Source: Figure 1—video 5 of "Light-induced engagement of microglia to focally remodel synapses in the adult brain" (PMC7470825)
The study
The authors use a two-photon laser to make tiny focal damage at or beside single synaptic structures in the retrosplenial cortex of living, anaesthetised adult male mice (3-4 months old), through a cranial window, and examine how microglia and synaptic structures behave.

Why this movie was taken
It is an example of the "Near-Spine-PD" experiment (PD = photodamage), in which a line of about 1 µm is irradiated about 0.5 µm from a chosen dendritic spine (850 nm, 1 s in total), so the spine itself is not directly hit. Microglia express tdTomato (red; tamoxifen-induced Cx3cr1-CreERT2) and a subset of cortical pyramidal neurons express EGFP (green; Thy1). Here green is a dendrite, red a microglial process, and yellow their overlap, which at this resolution does not prove physical contact. An orange line marks the laser target. A title card comes first. Images were taken every 10 min; the printed clock is in minutes and ends at 120'. Microglia were not depleted. No scale bar is stated for the movie.

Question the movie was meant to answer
After laser damage close to a spine, what happens to the microglial process and to the spines of the dendrite over time?

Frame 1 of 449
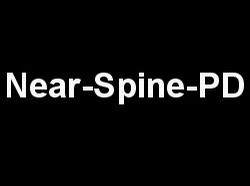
The system is a small patch of retrosplenial cortex in a living, anaesthetised adult mouse, where a pyramidal neuron's dendrite and a neighbouring microglial process share the neuropil. EGFP fills the dendrite and its spines, the small actin-rich protrusions that receive most excitatory input, while tdTomato fills the microglia. From other work, microglia in healthy cortex keep their cell bodies largely in place while their fine processes extend and retract over minutes. They sense ATP and ADP from injured cells, largely through P2Y12 receptors, and steer processes toward the source. Most adult spines are stable over hours, although a few appear or vanish.

The experiment places about 1 µm of laser damage roughly 0.5 µm from a chosen spine. The spine is not hit directly, but axons, glial processes or other unlabelled neuropil there probably are. The test is whether so small an injury draws in a microglial process, and whether nearby spines then persist, change shape or disappear. Spine loss alone would not establish microglial removal, since spreading damage or withdrawal by the neuron could also cause it.

Only the title card naming the Near-Spine-PD condition is visible, so the starting state of the dendrite and microglia cannot yet be judged.

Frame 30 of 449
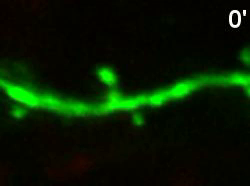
The dendrite starts intact: EGFP fills a continuous shaft with no breaks, and its spines are still attached. The most prominent spine has a bulbous head on a clear neck, the form usually linked in other work to an established, strong synapse with a large pool of AMPA receptors. Smaller, dimmer protrusions leave the opposite side of the shaft, one close to the base of this spine, and these give neighbours for comparison. The brighter stretches of shaft are probably thicker segments or spines pointing along the optical axis, rather than the regular beading of an injured dendrite.

Microglia are nearly absent from the immediate surroundings. Only faint tdTomato signal lies some distance off on the side opposite the large spine, probably a thin or out-of-plane process, and none overlaps the dendrite. Any process that later reaches the spine would therefore have to grow in. The laser target is not marked yet, so the large spine is only the likely one chosen.

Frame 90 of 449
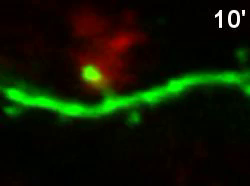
Microglia have answered the injury within ten minutes. The laser line lay just beyond the tip of the large spine, confirming it as the chosen one, and tdTomato-filled processes now occupy the damaged spot and spread around the spine's head and neck. They extend well beyond the 1 µm target in irregular, branch-like patches, so laser-induced autofluorescence alone is an unlikely explanation. They lie on the injured side, opposite the faint earlier signal, so they probably came from another branch or depth. ATP leaking from damaged neuropil is the likely attractant; its action through P2Y12 would suit this speed.

The spine survives and stays attached. Its head has tilted along the dendrite by roughly half a micrometre relative to the shaft, on a thinner, more oblique neck. Arriving processes may be pushing it, though local swelling or the spine's own actin remodelling could do the same. Overlap at head and neck fits close apposition, without proving contact. The shaft and the comparison spines persist, so the damage remains local.

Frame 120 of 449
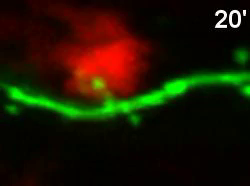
Microglial processes have now converged into a thick, nearly continuous mass over the injury, enclosing the spine's head on most sides. tdTomato is a cytoplasmic fill and ten minutes is too short for much new expression, so its rise means more microglial volume here. In other brain injuries, processes converge and swell at their tips to wall off damage, and this is probably a miniature version.

The spine is still attached but its visible head has shrunk. The head is a little over half as wide as at 10 minutes, dimmer in EGFP, and about half a micrometre closer to the shaft, while its thin neck carries about as much EGFP as before. A faint EGFP haze remains within the microglial territory, near where the head was. It could be a displaced part of the head or a fragment shed or nibbled off, but a blurred, out-of-focus head is also possible, so engulfment is not shown. Actin collapse within the spine could also shrink it. The comparison spine opposite persists and the shaft is unbroken, which argues against general dendritic injury.

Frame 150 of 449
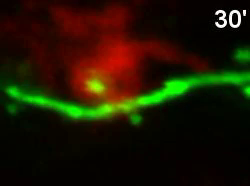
The microglia now surround the spine head and fill the gap between it and its dendrite, and tdTomato overlaps the shaft at the spine's base. The neck is masked where the two signals overlap, but EGFP still forms a dim bridge from head to shaft, nearly as bright as the thin neck at 10 and 20 minutes. Severing is therefore unlikely, although blur from head and shaft could add to such a faint bridge. The head is as wide and bright as it was at 10 minutes, so its small, dim state at 20 minutes was a passing shape change or partly a matter of focus. Since EGFP is quenched by acid, this brightness argues against the head sitting in a mature phagolysosome, though early engulfment or simple wrapping would both fit.

The microglial mass has become less dense but covers a wider area, and a slender process reaches toward the dendrite farther along, suggesting the initial convergence is giving way to remodelling. The shaft remains continuous, though dimmer beneath the overlap. The comparison spine opposite persists as the edge of the microglial signal comes close to it.

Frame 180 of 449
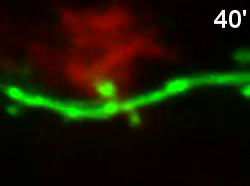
The microglia are loosening their hold on the spine, and the spine has survived their embrace. tdTomato around the head has fallen by about two fifths and the signal over the shaft by about half, and the slender process that reached toward the dendrite has shortened. The withdrawal is uneven: a thin tongue of microglial signal still runs from the spine's base across the shaft to the comparison spine, where overlap is slightly higher than at 30 minutes. The comparison spine is therefore no longer clear of microglia, and it persists too. The attracting signal is probably fading as damaged membranes reseal or are cleared and ectonucleotidases, including microglial CD39, break down ATP (CD39 and CD73 degrade extracellular ATP to adenosine, PMC5380357).

The spine head is bright and rounded, sits nearer the shaft, and is joined to it by a short EGFP bridge about twice as bright as at 30 minutes. The neck was probably thinned or tilted beneath the microglia and not cut. Easing pressure from the microglia or actin remodelling in the spine could explain the shift. Microglial wrapping has not yet meant removal.

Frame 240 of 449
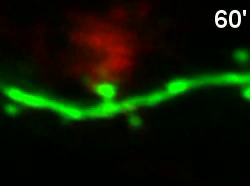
The microglial response is resolving around a spine that remains connected to its neuron. By 50 minutes the outlying processes have faded, leaving mainly one thick branch angled toward the head; by 60 minutes tdTomato is a more compact patch beyond the spine, with only weak overlap at the head's outer edge. EGFP stays bright, so dimmer imaging alone would not explain this, though movement in depth could contribute. A microglial remnant that stays on the injured side would suit continued clearance of damaged neuropil as the recruiting signal declines, but no uptake is visible.

The spine now has a bright, broad head on a short, distinct neck, strengthening the case that it was never severed. Faint EGFP wisps at its outer edge could be fine protrusions, such as spinules, or shed material. The comparison spine persists too, with slight tdTomato overlap near its base. EGFP shows structural survival, not whether the synapse still works.

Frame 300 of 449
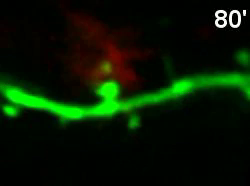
The spine seems to be sending a protrusion out among the microglial processes still on its injured side. At 70 minutes the faint wisp at the head's outer edge is a lobe continuous with the head; by 80 minutes a brighter, compact round body lies farther out, about 0.9 micrometre from the head's centre. A gap separates the two, but a very dim EGFP arc along one side of it hints at a tether. In hippocampal slice cultures, contacted spines grow head filopodia toward microglial processes (PMC5964317), which this resembles. A spinule pinched off, or a fragment nibbled away, remains possible, and overlap with tdTomato cannot tell inside from alongside.

The microglia shift slightly toward the head at 70 minutes, without clearly adding to the signal around it, and briefly extend a faint process along the dendrite again before thinning into tapered branches. The parent spine keeps a large head on a broad neck; EGFP is brighter along the dendrite too, so real enlargement is uncertain. The comparison spine persists. A faint EGFP thread, new at 80 minutes, rises from the shaft farther along, and a small stub shows on the shaft's uninjured side; both may be filopodia, though a change in focus could reveal them.

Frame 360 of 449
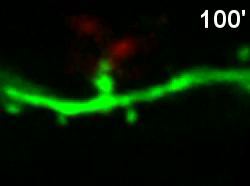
The microglia are withdrawing from the spine, and the small EGFP body they covered stays behind with the neuron. At 90 minutes it was brighter but still separated from the head by a dim gap, within tdTomato-filled processes. By 100 minutes the microglia have shrunk to two compact patches farther out, probably retracted or out-of-plane branches, with signal around the head down by more than half, while EGFP joins the body to a narrower, more elongated head.

This strengthens the case for a head protrusion over a shed fragment: cargo inside a microglial process should leave with it, and the 90-minute brightening argues against acidic digestion. The body has brightened and moved outward since 70 minutes and now lies slightly nearer the head again, as a protrusion on a thin tether would when it extends and begins to shorten. A fragment drifting back, or a change in focus, remains possible.

The parent and comparison spines persist. The faint thread farther along had already dwindled to a stump by 90 minutes, as a transient filopodium might, while the stub on the uninjured side of the shaft has become a distinct small protrusion. A shift in depth could contribute to both.

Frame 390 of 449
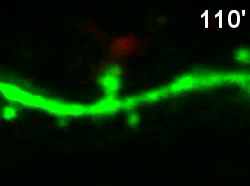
The parent neuron keeps its spine and seems to be drawing the extra EGFP-filled body into it. At 110 minutes the body sits directly on the head as a lobe dimmer than the head itself, slightly tilted, with no gap between them. Continuity over two successive time points strengthens the case for a protrusion that belongs to the spine and is now shortening, probably by actin disassembly, over a fragment held by microglia. A fragment lying against the head is still not excluded. The neck is distinct and somewhat longer than at 100 minutes.

The microglia remain withdrawn: one dim, compact patch lies beyond the lobe, and the second has thinned to a faint strand leading toward it, so the two are probably parts of one branch. A lingering process suits low-level surveillance or late clearance.

The comparison spine holds about the same EGFP as at 100 minutes while spines at either end of the dendrite and parts of the shaft brighten. This fits a slight tilt in focus or brighter imaging rather than growth or loss. The small protrusion on the uninjured side of the shaft is still present.

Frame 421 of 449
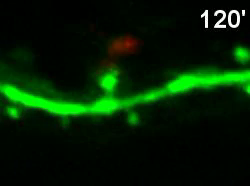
The spine has outlasted the microglial response: two hours on, its bright, rounded head is still joined to an unbroken dendrite, though by a thinner, dimmer neck than at 110 minutes. The extra lobe has dwindled to a faint cap on the head, which supports continued retraction of a protrusion. Trimming by microglia remains possible, because weak tdTomato signal still reaches the cap, and a small focus change could also dim both cap and neck.

The microglia keep one compact process beyond the head, while the strand leading to it has nearly faded. Overall signal around the head is as low as at 110 minutes, so the faint extension toward the spine suggests light surveillance or late clearance rather than renewed wrapping. The comparison spine and its neighbours persist, and the small protrusion on the uninjured side of the shaft is fainter.

In this example, then, damage beside a spine drew microglia in within ten minutes and led to close wrapping, yet the spine was reshaped and not removed. Microglial proximity alone was not enough to eliminate it within two hours. Whether the wrapping protected the spine or altered its synapse cannot be judged without microglia-depleted or functional comparisons.

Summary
Microglia patrol the cortex with motile processes and, in other work, follow ATP from injured cells through P2Y12 receptors (PMC6700820). A dendritic spine can reshape itself through its actin skeleton. Here, a micrometre-scale injury beside one spine brought both behaviours together. Before damage, the dendrite and its spines were intact and microglia were nearly absent nearby. By 10 min tdTomato-filled processes occupied the injury, probably drawn by leaked ATP, and the spine had tilted about half a micrometre. They converged into a dense mass by 20 min, when the head looked small and dim, and surrounded it at 30 min, when its neck was only a dim EGFP bridge. By 40 min the mass had loosened, the bridge was brighter and the head sat nearer the shaft, while a tongue of microglial signal crossed to the comparison spine. tdTomato around the head stayed near one level from 60 to 90 min, then fell by more than half by 100 min, leaving two patches, and one by 120 min. An EGFP lobe on the head at 70 min became an apparently separate body at 80–90 min, rejoined the head by 100 min and dwindled to a faint cap by 120 min. The shaft stayed continuous.

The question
Damage close to the spine rapidly attracted microglial processes, which wrapped it closely and then largely withdrew, while the target spine and the comparison spine near its base survived for two hours. The comparison spine was itself overlapped by microglia at about 40–50 min, so it is not a contact-free control. The target spine changed shape, position and brightness but was not lost. The movie answers this clearly for this one spine: compare the pre-damage image with 10–30 min for recruitment and wrapping, 40 min for loosening, and 100–120 min for withdrawal and survival. As a general answer it is partial. The paper's other Near-Spine-PD example shows similar recruitment, and its microglia-depleted example shows essentially no tdTomato response, with the target spine head still present at 120 min. Single examples give no frequency, overlap does not prove contact, and this movie cannot show whether microglia protected, reshaped or merely accompanied the spine.

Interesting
1. The spine head probably extended a protrusion toward the microglia and then drew it back. The EGFP body went from a joined lobe (70 min) to apparently separate, with a hint of a tether (80–90 min), to joined (100 min) to a faint cap (120 min). Microglial contact induces such head filopodia in slice cultures (PMC5964317), and another movie of this paper, described as a transient head filopodium, shows one from a spine beside the target. I am fairly but not fully confident, since a shed fragment or focus change could mimic this. Faster super-resolution STED imaging with a membrane label, with and without microglia, would test it.

2. The dendrite may have grown other protrusions near the injury. A stub on the uninjured side of the shaft, hinted at by 10 min but not evident at 20–50 min, shows from 80 min, is clearest at 100–110 min and fades at 120 min. A thread farther along appears at 80 min and is nearly gone by 90 min, shortly after a thin microglial process extended that way at 70 min. Injury or microglial signals might promote filopodia, but confidence is low because a tilt could reveal existing structures. Full z-stacks, sham irradiation and next-day imaging would test this.

3. Microglial withdrawal seems to come in steps. tdTomato near the head fell from 20 to 60 min, held until 90 min, and then dropped. Lingering damage signals, contact with the growing protrusion or a change in focus could explain the plateau; confidence is low to moderate. Imaging every minute with an ATP sensor and P2Y12 blockade could separate them.

